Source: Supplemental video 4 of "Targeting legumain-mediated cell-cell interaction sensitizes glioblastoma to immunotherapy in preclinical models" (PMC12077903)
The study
The authors ask what macrophage LGMN does in macrophages themselves and in glioblastoma cells, using cultured macrophages, tumour cells and mouse tumour models.

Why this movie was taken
It belongs to a set of live recordings of cultured macrophages with or without an LGMN inhibitor (C11 or RR-11a). From the video order, this should be mouse Raw264.7 macrophages, the second movie of the RR-11a pair, so probably the RR-11a-treated well (20 nmol/L) with Video 3 as its control; the file carries no label confirming this. Cells were in 96-well plates in an Incucyte imager, imaged every 15 min for 24 h according to the methods; this file has 91 frames and no printed clock or scale bar. Single grey panel. Coloured lines and circles are an overlay, apparently from the TrackMate tracking software used to reconstruct cell paths and measure speed; they are not fluorescence, and the colour code is not explained.

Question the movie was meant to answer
How do the macrophages move in this condition, for comparison with the paired movie?

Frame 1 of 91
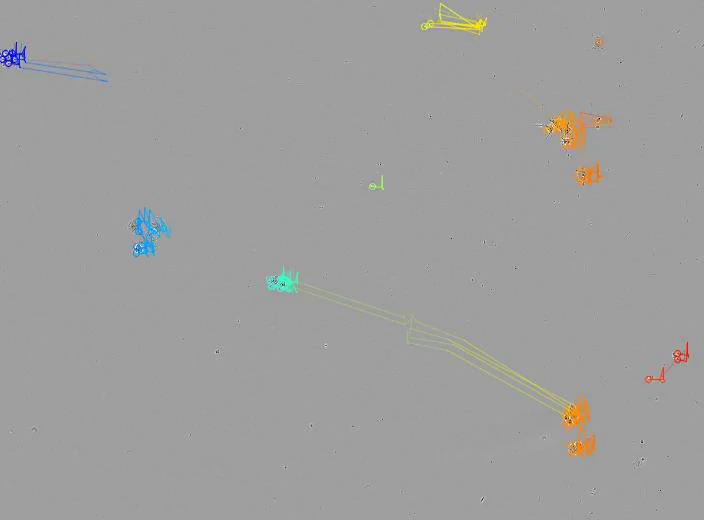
Macrophages crawl by pushing out actin-rich protrusions, gripping the substrate through integrins and pulling the rear forward with myosin; in a uniform dish with no gradient, they usually wander rather than travel in one direction. Legumain is an asparaginyl endopeptidase, mainly active in acidic endolysosomes, where it helps mature cathepsins, and it can also be secreted. RR-11a blocks its active site, so this well, probably the treated one, asks whether Raw264.7 cells still move normally without that activity. One possible route is adhesion: in other work added legumain broke down fibronectin and collagen I, and RR-11a prevented it (PMC4964568). This recording cannot show whether that happens here.

At the start, the macrophages appear sparse: small refractile bodies, some gathered in tight groups, lie on mostly empty substrate. I see no broad spread sheets or long protrusions, so the cells may be rounded or weakly spread, though at this magnification some specks could be debris.

The paths are already drawn in this first frame, so they must include positions the tracking assigns to later times, and they show no movement yet. Similar sideways and upward strokes recur around distant groups, which suggests field shifts shared by all cells. The long, straight, nearly parallel lines leaving the lower-right group could link different objects or record a fast-moving one. Only displacement of the cell bodies relative to their neighbours will show real crawling.

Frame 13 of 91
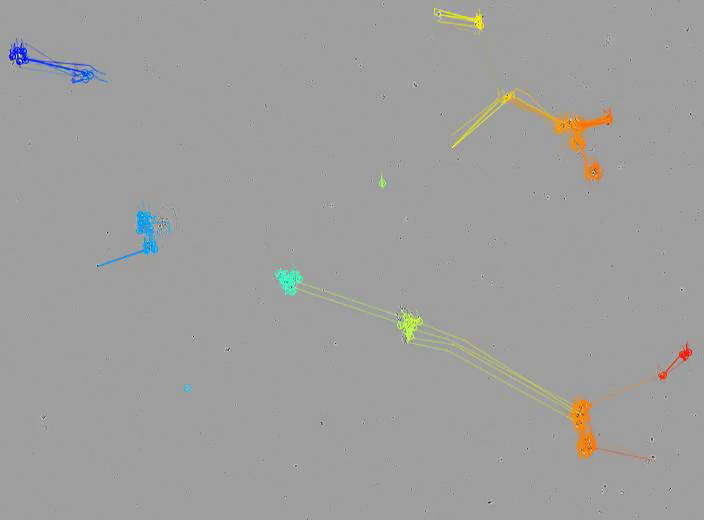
Over these 3 h, the established macrophage groups mostly hold position. The small offset they share early on, also seen in the isolated tracked object, is a field shift, and they then keep nearly constant spacing. Little net travel fits cells that remain adherent, perhaps probing locally with short protrusions, but neither protrusions nor rearrangement within groups can be resolved.

The clearest change is a loose, textured cluster of several small bodies that arrives on empty substrate between the lower-right and central groups. It is absent at frame 7, caught in transit on the long track lines at frame 8, and about two of its own widths closer to the central group at frame 9, where it stays. Such a step, many small-body widths in 15 min, is far too fast for a macrophage to crawl, so a floating clump probably drifted in and settled. The short stretch of line between those two positions therefore records a real body; the longer stretch back to the lower-right group does not, because no body is seen leaving that group. Most background specks change place between frames and may be drifting debris.

Lines appear, brighten and fade, so the overlay shows a moving time window that includes future positions. Without the control, this stability cannot be attributed to legumain inhibition.

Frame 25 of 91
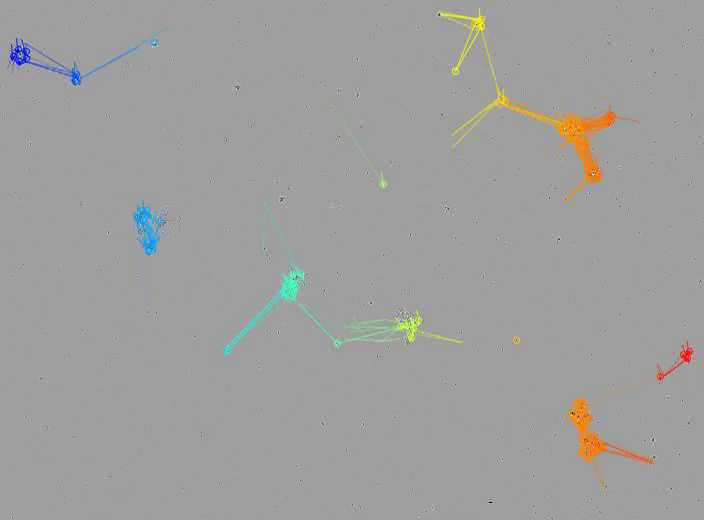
The macrophage groups again mostly stay put over these 3 h, which fits cells holding their adhesions and, at most, probing and reshuffling locally. The apparent upward jump at frame 21 is shared by distant groups and the isolated object and is reversed by frame 23, so it is a field shift rather than coordinated crawling. The textured cluster that drifted in earlier persists in place, suggesting that it has settled or attached, though persistence alone does not show that it is alive.

The long lines along which it arrived, and their continuation to the neighbouring groups, fade as the time window moves on. By frames 24-25 a new bundle of nearly parallel lines extends from the cluster toward the space below the central group, while the cluster itself has barely moved. Unlike single straight lines between separate bodies, which probably join different objects, such a bundle could be a path not yet travelled. Links within the upper-right group become denser, but I cannot tell real exchange of cells from swapped identities there. Neither division nor sustained migration is resolvable, and low displacement still cannot be assigned to RR-11a without the control.

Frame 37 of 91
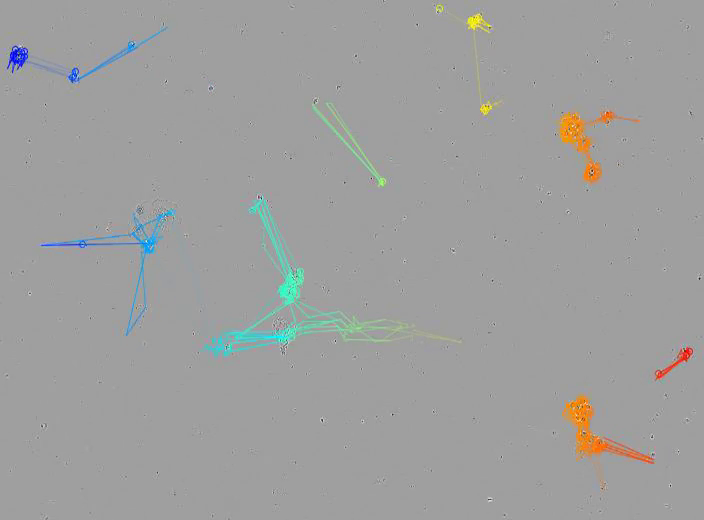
The main event is a real displacement: the textured cluster in the lower centre, stationary until frame 30, travels several of its own widths over the next 1.75 h. It passes just beneath the central macrophage group while its neighbours hold position. This cannot be a field shift, and it weakens my earlier reading that the cluster had settled firmly. It heads the same way as when it first arrived. Its bundled tracks run along the body's path and extend ahead of it, so these particular lines record motion, unlike the straight back-and-forth links between separate bodies elsewhere.

The movement comes in uneven steps, with a pause of about three frames (32-34) between two runs, and the texture stays together while its outline changes. The cluster is as broad as some of the macrophage groups and carries several detections, so it is more likely an aggregate of small bodies than one large cell. A loosely attached clump pushed by convection fits best; collective crawling remains possible, but no leading edge is resolved. Several tracks assigned to one such body would count a single movement repeatedly. Most other groups remain adherent in place, so motility appears uneven, with no attributable RR-11a effect.

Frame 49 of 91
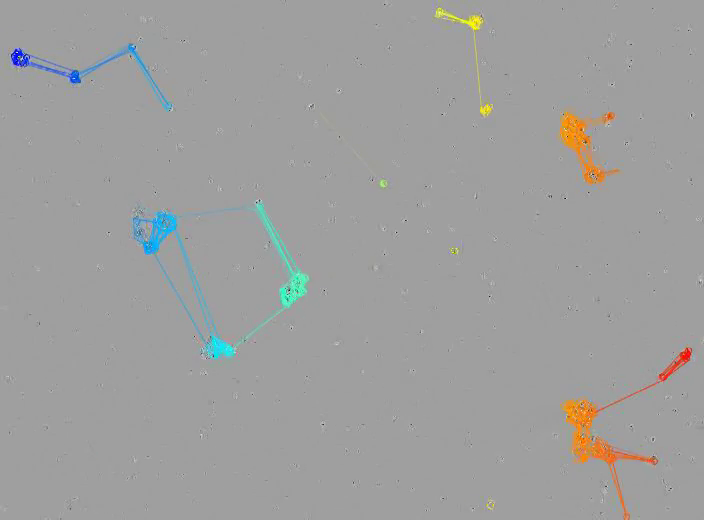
The mobile cluster finishes its run almost at once and then stops. Between frames 37 and 39 it covers two to three of its own widths, most of it in one 15-min step, moving away from the central macrophage group. It ends on top of a small body that had stayed in place there throughout the approach, and for the next 2.5 h it remains where it landed. A step of many small-body widths in 15 min is too fast for crawling macrophages, which are usually much slower and steadier, so a loose clump carried by medium flow is the better explanation. Its arrest at an already attached body suggests that it snagged on or stuck to it, although the contact itself is not resolved. The old tracks fade as the time window moves on, and straight links to neighbouring groups replace them without any body crossing the gaps.

The other groups hold their places, consistent with stable adhesion. The granular patch in the left group gains detections with little displacement, which could reflect local reshaping or simply better spot recognition. Mean speed here could therefore be dominated by one brief transport event, and no effect of RR-11a can be inferred.

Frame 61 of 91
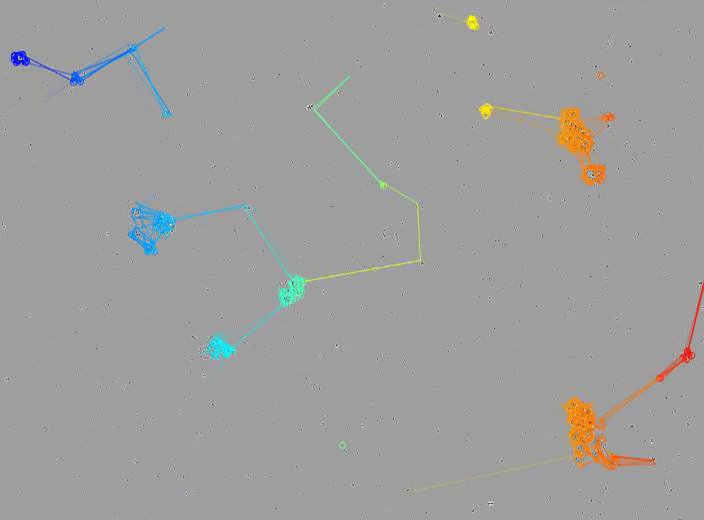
The macrophage groups remain anchored for another 3 h, including the previously mobile cluster, so its earlier run was followed by lasting arrest rather than continued travel. This fits renewed adhesion or a clump that has snagged; without a resolved leading edge I cannot tell which.

The only clear relocation is by a small body between the left and central groups. It holds still until frame 53, looks drawn out between its old and new positions at frame 54, has shifted about two body widths toward the left group by frame 55, then mostly pauses, while its neighbours barely move. A weakly spread macrophage could do this by extending, re-gripping and letting go at the rear, and this is the best candidate for real crawling so far, but a loosely attached particle could also be nudged.

The upper-right and lower-right groups become slightly broader, by roughly a fifth in tracked area, with more bodies visible in and beside them. Cells dividing, flattening or joining from the substrate could do this; so could better detection. The left granular patch gains denser local tracks within a nearly fixed outline. The long chain extending from the central group brightens without any body travelling along it, so it again looks like false linkage. An RR-11a effect on motility remains unassignable.

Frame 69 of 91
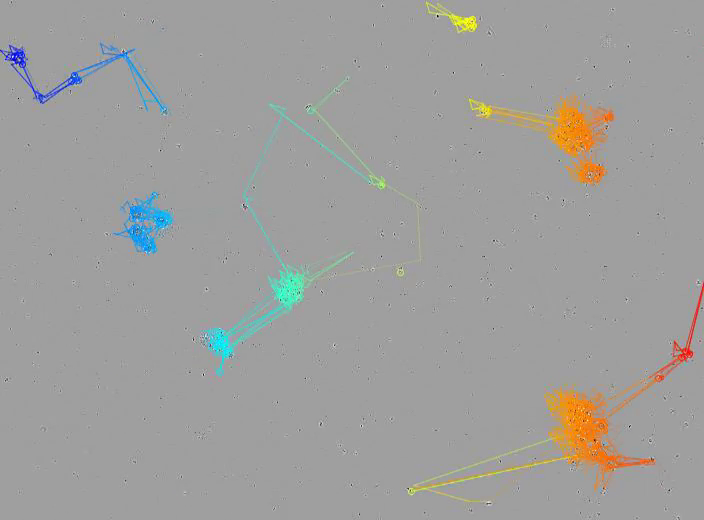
The macrophage groups keep their positions over these 2 h, including the cluster that travelled earlier, so adhesion still appears to outweigh net crawling. In the lower-right group, the tracks spread well beyond the cell bodies from about frame 64, but the bodies do not visibly advance into that area. This is not colony expansion or macrophages scattering. Similar up-and-left strokes develop at almost the same time around distant groups and isolated bodies, far more than the bodies themselves shift. Since the overlay seems to include future positions, it probably anticipates another field shift common to all cells.

The lower-right group also gains stronger links to a distant small body that stays in place, and the former traveller's links to the central group multiply without any transfer of cells. False linkage remains the better explanation. Local probing or exchange within groups could continue unresolved beneath the tracks, but nothing here separates an RR-11a effect from ordinary anchorage.

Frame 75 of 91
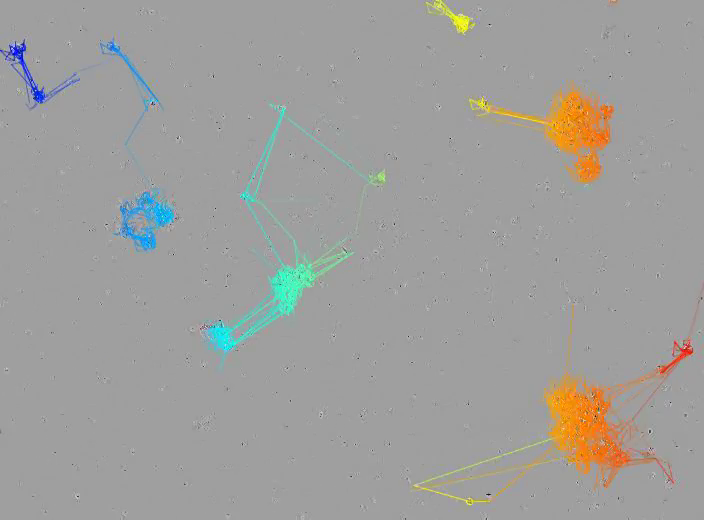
The macrophage groups keep their places, but the upper-right group is broadening: by frame 75 its main mass reaches across the gap toward its small neighbours, with cell bodies visible over a wider area than at frame 69. Cells flattening out of a tight clump, dividing or joining from nearby could all do this, and sharper detection could add to it. No cell is seen leaving a group. In the lower-right group the bodies have not clearly spread as far as the tracks drawn around them.

At frames 71-72 every group and isolated body jumps sideways and then upward together; the sideways part is undone by frame 73, and all sit slightly higher afterward. That is the shared field shift the spreading tracks anticipated, so part of the widened tracks reflects it rather than crawling.

One path gives direct evidence of false linkage: left of the lower-right group, the marked position switches among separate small bodies from one 15-min frame to the next, while none of them crosses the gaps. Counted as motion, such switches would add apparent speed that no macrophage produced.

In the left group, tracks come to outline a ring around an emptier centre, perhaps because cells move or change shape around the edge of a clump, but the bodies show no resolvable circulation. Background specks have become more numerous over many hours, so faint new granular patches near the groups could be settling debris or cells. No RR-11a effect can be assigned.

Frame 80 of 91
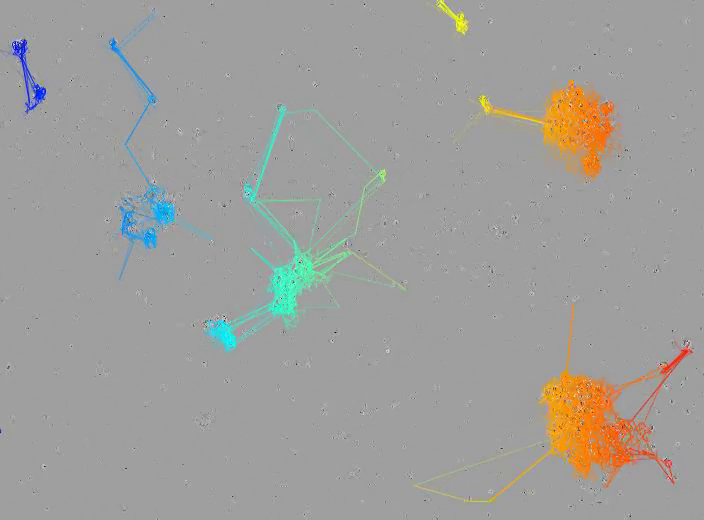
Three macrophage groups enlarge in place during this 1.25 h. The upper-right group spreads further around its former satellites, the central group grows a lobe on its upper and lower sides, and the lower-right group changes most: cell bodies now appear across a much wider area, including its right flank, where at frame 75 there were mainly tracks. This weakens my earlier view that those tracks reflected only a field shift. The field is steady sideways here and moves only a few body widths or less vertically, in all groups alike, so it cannot explain growth in every direction. Division, flattening of piled-up cells or recruitment of neighbours would each fit. Specks also become more distinct across empty substrate, so better focus or settling debris could reveal bodies already there. I cannot follow any one body outward, and no cell is seen leaving a group, so this is broadening of attached colonies rather than travel.

The faint granular patch below the former traveller persists in place, arguing against a momentary focus change, though not proving that it is a living, spread cell. The left group's ring of tracks remains without resolvable circulation, and the central group's new long links lack a travelling body. An RR-11a effect remains unassignable.

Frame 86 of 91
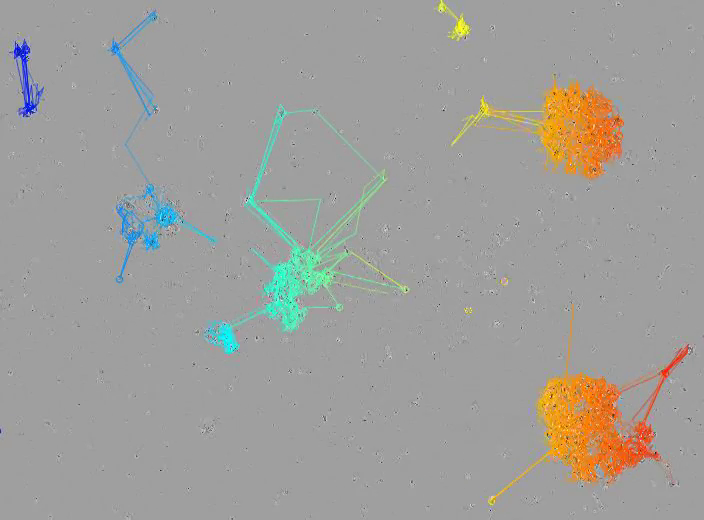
The three right-hand and central macrophage groups keep enlarging over this 1.5 h, by roughly 15-25% in tracked area, while staying where they are. They now look like continuous patches packed with small bodies, as expected if cells divide or flatten while remaining in contact, though neither process is resolved. The lower-right group's flank consolidates instead of scattering: its outlying tracks fade and the rest draw into a compact patch around bodies that stay joined to the colony. This weakens the idea that cells were escaping from that edge, but not that the colony was growing. Gaps open among this group's tracks without visible retreat of the bodies, so they probably reflect the shifting track window rather than cell loss.

Isolated detections again expose false links. Above the lower-right group, a speck at the tip of a long line is marked at frame 82 and then remains there unmarked, with nothing crossing the gap. Marks likewise appear at the ends of the left group's lines by frame 86 without a body seen travelling outward. The faint patch below the former traveller persists, compatible with spread cells or settled debris. Local probing or reshuffling within groups remains possible but unresolved, and no RR-11a effect can be assigned.

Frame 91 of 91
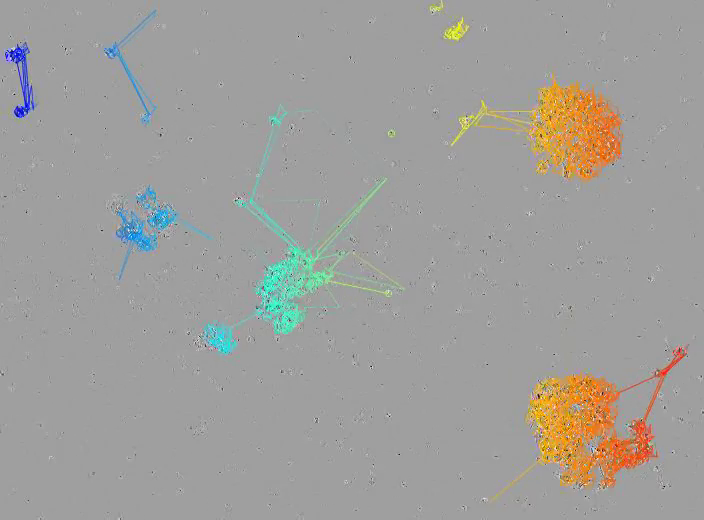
The macrophage groups end the recording in place but much larger than they began: over this last 1.25 h the upper-right, central and lower-right colonies are densely filled with small bodies right up to their borders, and they are still broadening slightly. No cell is seen leaving a colony, and the former traveller stays arrested. By frame 91, isolated bodies, the faint granular patch and the left edges of both right-hand groups sit slightly to the left together. That is a shared field shift, so the last leftward step of those edges is not colony advance.

In the lower-right group, tracks between the main mass and its right flank thin until the flank looks nearly separate, but the bodies do not visibly pull apart. The left group's ring likewise breaks into patches, which weakens the idea of cells circulating around its edge. Both changes fit a track window running out of future positions at the movie's end, which also uncovers more of the bodies.

Across the run, attached colonies that expand in place, with little travel, fit best. Division, flattening and recruitment remain possible causes of the expansion. The one large displacement was probably passive. Field shifts and false links could inflate measured speed, so any RR-11a effect needs the control analysed with the same corrections.

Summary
Macrophages crawl by protruding actin-rich edges, gripping through integrins and retracting with myosin. Legumain, an endolysosomal protease, could influence this indirectly, but the movie does not show its activity. Assuming 15-min intervals, the recording spans about 22.5 h. The established groups kept their places throughout, with brief shared displacements that were field shifts.

The largest lasting change was colony expansion in place. Between frames 1 and 91 the tracked area grew about threefold in the upper-right group, fivefold in the central group and sixfold in the lower-right group, most of it after about 15 h, and small bodies fill these areas at the end. If division alone explained the growth after frame 61, cells would have to double about every 4-5 h, which is too fast for mammalian cells. Flattening of piled-up cells, recruitment or better detection must therefore contribute. No division was resolved.

One textured cluster drifted in at 1.75-2 h (frames 8-9), moved again at 7.25-9.5 h (frames 30-39), then stopped on a small attached body beyond the central group. Its largest single steps, about nine small-body widths in 15 min, point to passive transport. One small body shifted about two body widths at 13-13.5 h (frames 53-55).

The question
This movie answers the question partly. In this probably RR-11a-treated well, macrophages mostly remain in attached groups that broaden in place, with little sustained directional travel and possible unresolved local motion (frames 1, 37, 61, 80 and 91). The main exception is the cluster run in frames 30-39, which was probably not crawling.

Track lengths are poor guides to speed here, because many lines join separate bodies (clearest at frames 73-76) and shared field shifts add apparent motion. The paired movie (Supplemental Video 3, presumably the control) shows the same kind of behaviour: groups that stay put, three that enlarge about three- to sixfold, and long links between bodies. Whether RR-11a slows, speeds or spares migration therefore cannot be judged by eye; both movies need identical analysis with field shifts and false links removed.

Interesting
Three groups enlarge, while the left group and former traveller expand much less (frames 1, 61 and 91). The paired movie also has both enlarging and unchanging groups, so this unevenness need not depend on treatment. It could reflect local differences in proliferation, spreading or recruitment. I am confident that the colonies grow, but not of the cause. In other work, lowering legumain in Raw264.7-derived macrophages reduced both proliferation and migration (PMC6930372), so separating the two matters here. Nuclear labelling with EdU and hand-checked tracking would distinguish division from arrival.

The textured cluster moves as a unit, then arrests where a small body was already attached (frames 30-49). It could be a macrophage aggregate that was carried and re-adhered, or a clump of debris that snagged. I am confident of the displacement, and fairly confident that its fastest steps were passive. Faster imaging with membrane and actin labels, plus drifting beads to report flow, would test this.

Specks become steadily more numerous across the substrate from start to finish, about sixfold, and about fourfold in the paired movie, while a granular patch persists below the former traveller late in the run (frames 80-91). Cell fragments, released material, faint spread cells or refocusing are possible, and the treatment is not needed to explain it. I am confident of the appearance, not its origin. Viability and annexin V dyes, focal stacks and cell-free wells would help.

